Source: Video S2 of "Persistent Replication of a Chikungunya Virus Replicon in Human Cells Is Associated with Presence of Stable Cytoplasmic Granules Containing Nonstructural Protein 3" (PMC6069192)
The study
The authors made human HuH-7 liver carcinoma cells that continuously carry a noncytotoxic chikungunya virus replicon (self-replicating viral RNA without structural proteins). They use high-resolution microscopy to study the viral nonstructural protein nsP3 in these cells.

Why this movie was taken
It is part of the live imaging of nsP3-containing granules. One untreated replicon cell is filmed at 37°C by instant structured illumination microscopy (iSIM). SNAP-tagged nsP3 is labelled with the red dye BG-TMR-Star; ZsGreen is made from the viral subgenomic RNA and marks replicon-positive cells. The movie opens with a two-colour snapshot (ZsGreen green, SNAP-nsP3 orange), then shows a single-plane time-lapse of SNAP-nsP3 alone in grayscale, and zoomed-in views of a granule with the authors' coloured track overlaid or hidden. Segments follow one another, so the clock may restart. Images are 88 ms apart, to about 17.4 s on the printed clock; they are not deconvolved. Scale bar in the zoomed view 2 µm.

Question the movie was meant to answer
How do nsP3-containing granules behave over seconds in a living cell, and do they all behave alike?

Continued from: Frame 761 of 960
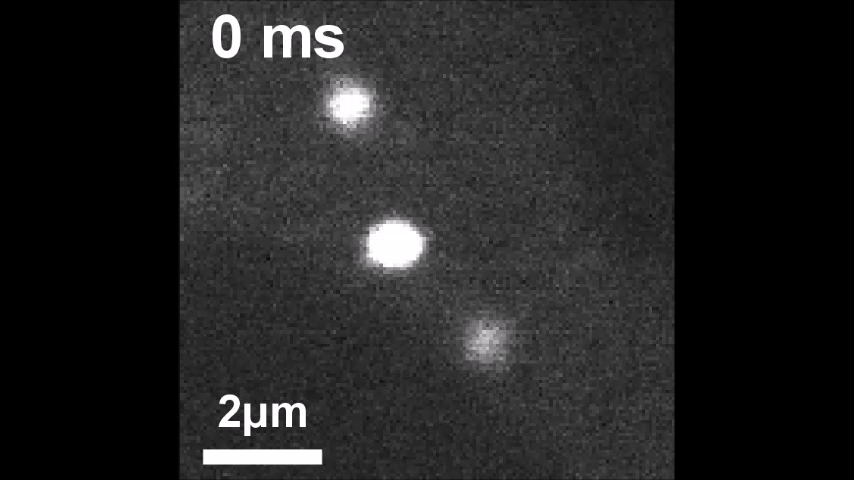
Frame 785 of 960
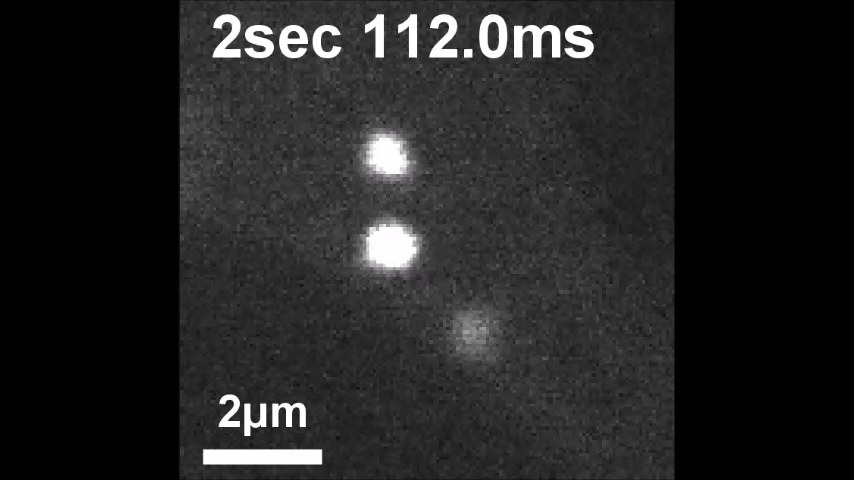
With the track hidden, the nsP3 traveller itself shows a fast start, a slowdown and a bend in its first run. It covers about 0.7 µm in the first second, then only about 0.4 µm in the next, as its path turns roughly 35° more directly toward the neighbour. Motor-driven cargo following a curved microtubule, or switching filaments, could turn and slow this way, but so could an obstacle in crowded cytoplasm.

The traveller also sharpens and brightens during its fast phase while the faint granule ahead dims, so a single focus shift shared by all three granules is unlikely.

The neighbour moves less than 0.1 µm. The faint granule drifts about 0.25 µm toward it, so that granule is not strictly stationary, and its later position is a weak test of whether the traveller arrived. As a replay, this adds no independent example of transport.

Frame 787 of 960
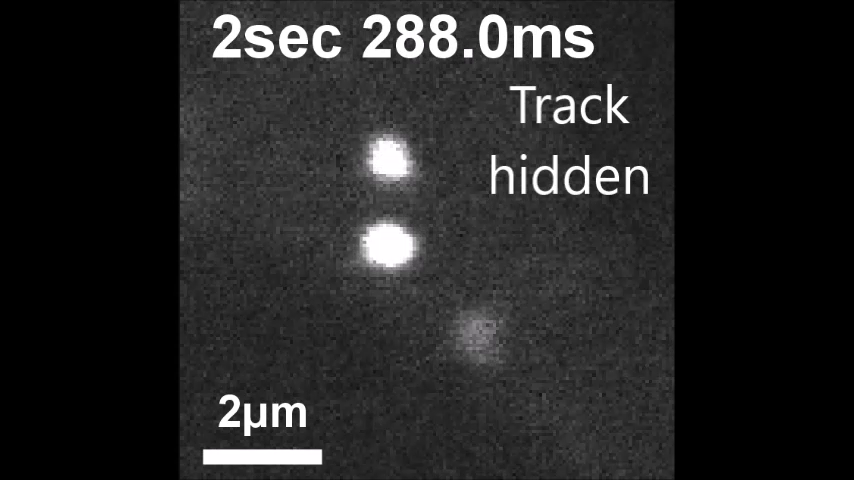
The nsP3 granules barely change over this 0.18 s. The traveller edges less than 0.1 µm toward its neighbour, leaving their centres about 1.5 µm apart. That fits the slower part of its first run, but the shift is about the size of localisation error, so it cannot show whether a motor is pulling steadily or the granule is only jiggling.

The neighbour wobbles by about 0.05 µm, mostly sideways, as expected of a confined or tethered granule. The faint granule's blurred centre shifts by less than 0.1 µm, slightly away from the neighbour. It therefore does not continue the drift toward the neighbour noted just before, which may have been wandering or a changing out-of-focus shape rather than directed travel.

All three granules remain separate, with no contact or exchange of material visible. On this timescale the traveller and the confined granules look much alike; only movement summed over seconds tells them apart.

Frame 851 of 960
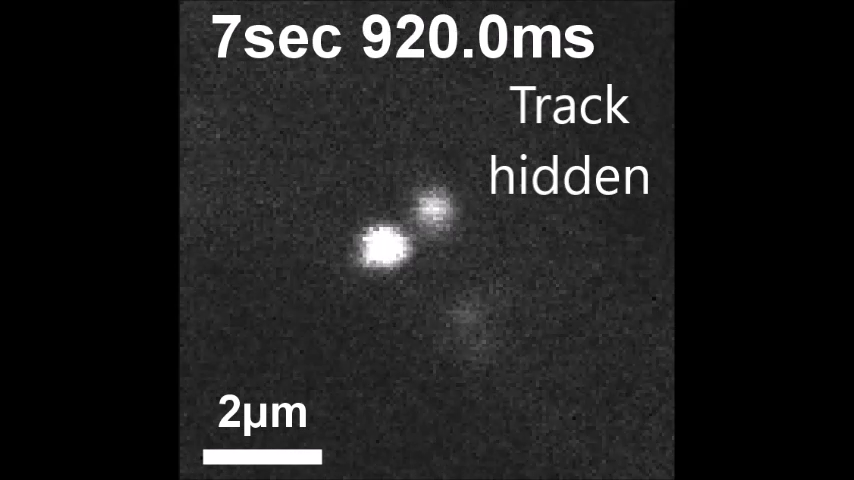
The nsP3 traveller does not run into its neighbour. It veers around it and then stalls. It covers about 0.6 µm in 0.9 s and 0.5 µm in the next 1.1 s, turning sideways so that the centres stay about 0.9-1.0 µm apart. A bend in its unseen track, or steering around an obstacle, could cause this; attraction to the neighbour is less likely.

By 5.1 s it has advanced only about 0.3 µm more, then slips back about 0.25 µm by 6 s, and for the next 2 s it moves no more than about 0.1 µm. At 7.9 s it sits almost exactly where it was at 4.2 s. A brief excursion followed by tight confinement is what a tether or opposing motors might produce.

The traveller blurs most at 5.1 s and is sharper by 7.9 s, so it probably also moved in depth. The faint granule keeps fading without recovering, through bleaching, defocus or both.

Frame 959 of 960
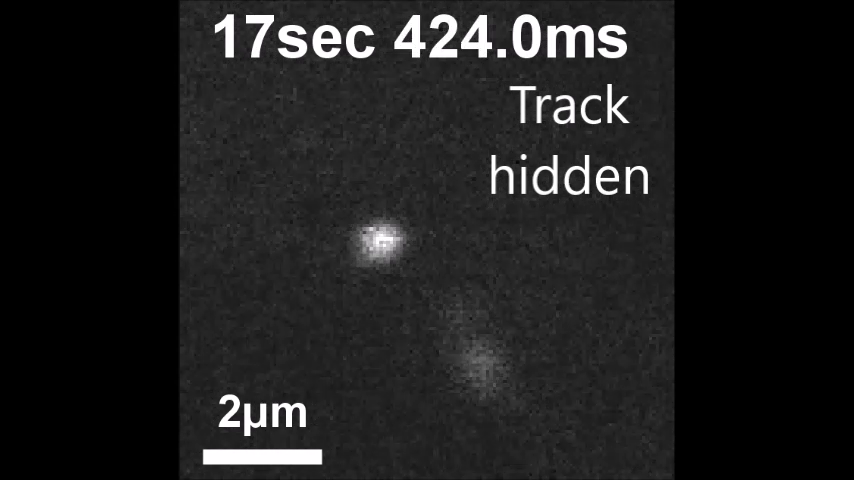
The nsP3 traveller leaves its confinement, rounds its neighbour and probably overtakes the faint granule before stopping. It first slips back about 0.25 µm by 9 s, partly together with the neighbour, and sharpens. It then averages about 0.45 µm/s from 9.5 to 11.1 s and about 0.6 µm/s to 12.7 s as it blurs. A broad patch advances more slowly, at about 0.4 µm/s, stops near 16 s and slips back about 0.25 µm by the end. The neighbour ends only about 0.1 µm from where this interval began, as expected of local motor-driven transport beside a tethered or confined granule.

A weak trace remains near the faint granule's old site, about 0.9 µm behind the final patch. Passage without merging is therefore likelier than fusion, though part of an elongated faint structure coming into focus could look similar.

The neighbour also dims between 11.1 and 12.7 s, so a shared focus change may contribute to the traveller's fading. Over seconds, these granules do not behave alike: one alternates runs and stalls while another nearby stays confined.

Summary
This HuH-7 cell carries self-copying chikungunya RNA. ZsGreen reports subgenomic RNA expression through the cytoplasm, while SNAP-nsP3 collects in granules of different sizes. From 0 to about 4 s, one nsP3 granule beside the nucleus advances unevenly, averaging roughly 0.5 µm/s, and bends around a brighter neighbour. From about 4 to 10 s it stays in a small zone, with a brief excursion near 5 s. It then resumes the same general heading at about 0.4-0.8 µm/s, slows, and its track ends shortly after 15 s, about 4.8 µm from its start. The neighbour shifts only 0.1-0.2 µm, so drift of the whole cell cannot explain the trip. The traveller blurs late but probably passes a faint granule without merging. Across the nucleus, an untracked small granule also moves about 1.7 µm between about 5 and 12 s. Most others jiggle, shift locally or hold position. Microtubule motors are the likely cause, and in other alphavirus work spherule-bearing vesicles travel along microtubules (PMC8399458), but neither motors, filaments nor membranes are labelled here. The later segments replay the same 17.4 s.

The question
The movie answers it for this cell: granules do not all behave alike over seconds. One alternates runs with a reversible stall (frames 97-349 with the track; 391-559 and 761-959 without it), while its neighbour stays confined; the zooms show this best (frames 561-759 and 785-959). A second granule makes a slower directed trip, about 0.25 µm/s, and a small granule near its start moves roughly 1 µm the opposite way (frames 181-305 and 391-507). A peripheral pair parts from about 1 to 1.8 µm, whereas the typical granule ends only about 0.2 µm from its start over 15 s and the large perinuclear body moves no more than that. Mobility is therefore graded, with directed travel in a small minority. How common it is across cells remains unknown: this is one cell, one plane and 17.4 s. The mechanism and any viral function are not shown.

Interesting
1. The large perinuclear body looks rich in both nsP3 and ZsGreen, but most granules carry ZsGreen-channel signal in a similar proportion to nsP3, so much of it may be crossover or display. Only part of the body's rim exceeds that. It could be a reporter shell, a degradative compartment or channel offset. Confidence that it differs in kind is low. Test with single-colour and unlabelled controls, plus LAMP1, p62 and G3BP staining.

2. The traveller blurs near 5 s and sharpens again before its second run. It may change depth during the stall, perhaps by switching filaments. Confidence is moderate for a focus change, low for the cause. Fast volumetric imaging with labelled microtubules, and nocodazole or dynein inhibition, would test it.

3. Two small granules that start about 1 µm apart across the nucleus move in opposite directions, ending roughly 3.6 µm apart, while granules around them stay nearly still. One heads toward the perinuclear body. Opposite motors or filaments of opposite polarity could do this, so neighbours need not share a fate. Confidence is high for the movement, low for the cause. Tracking all granules with labelled microtubules, before and after nocodazole, would test it.

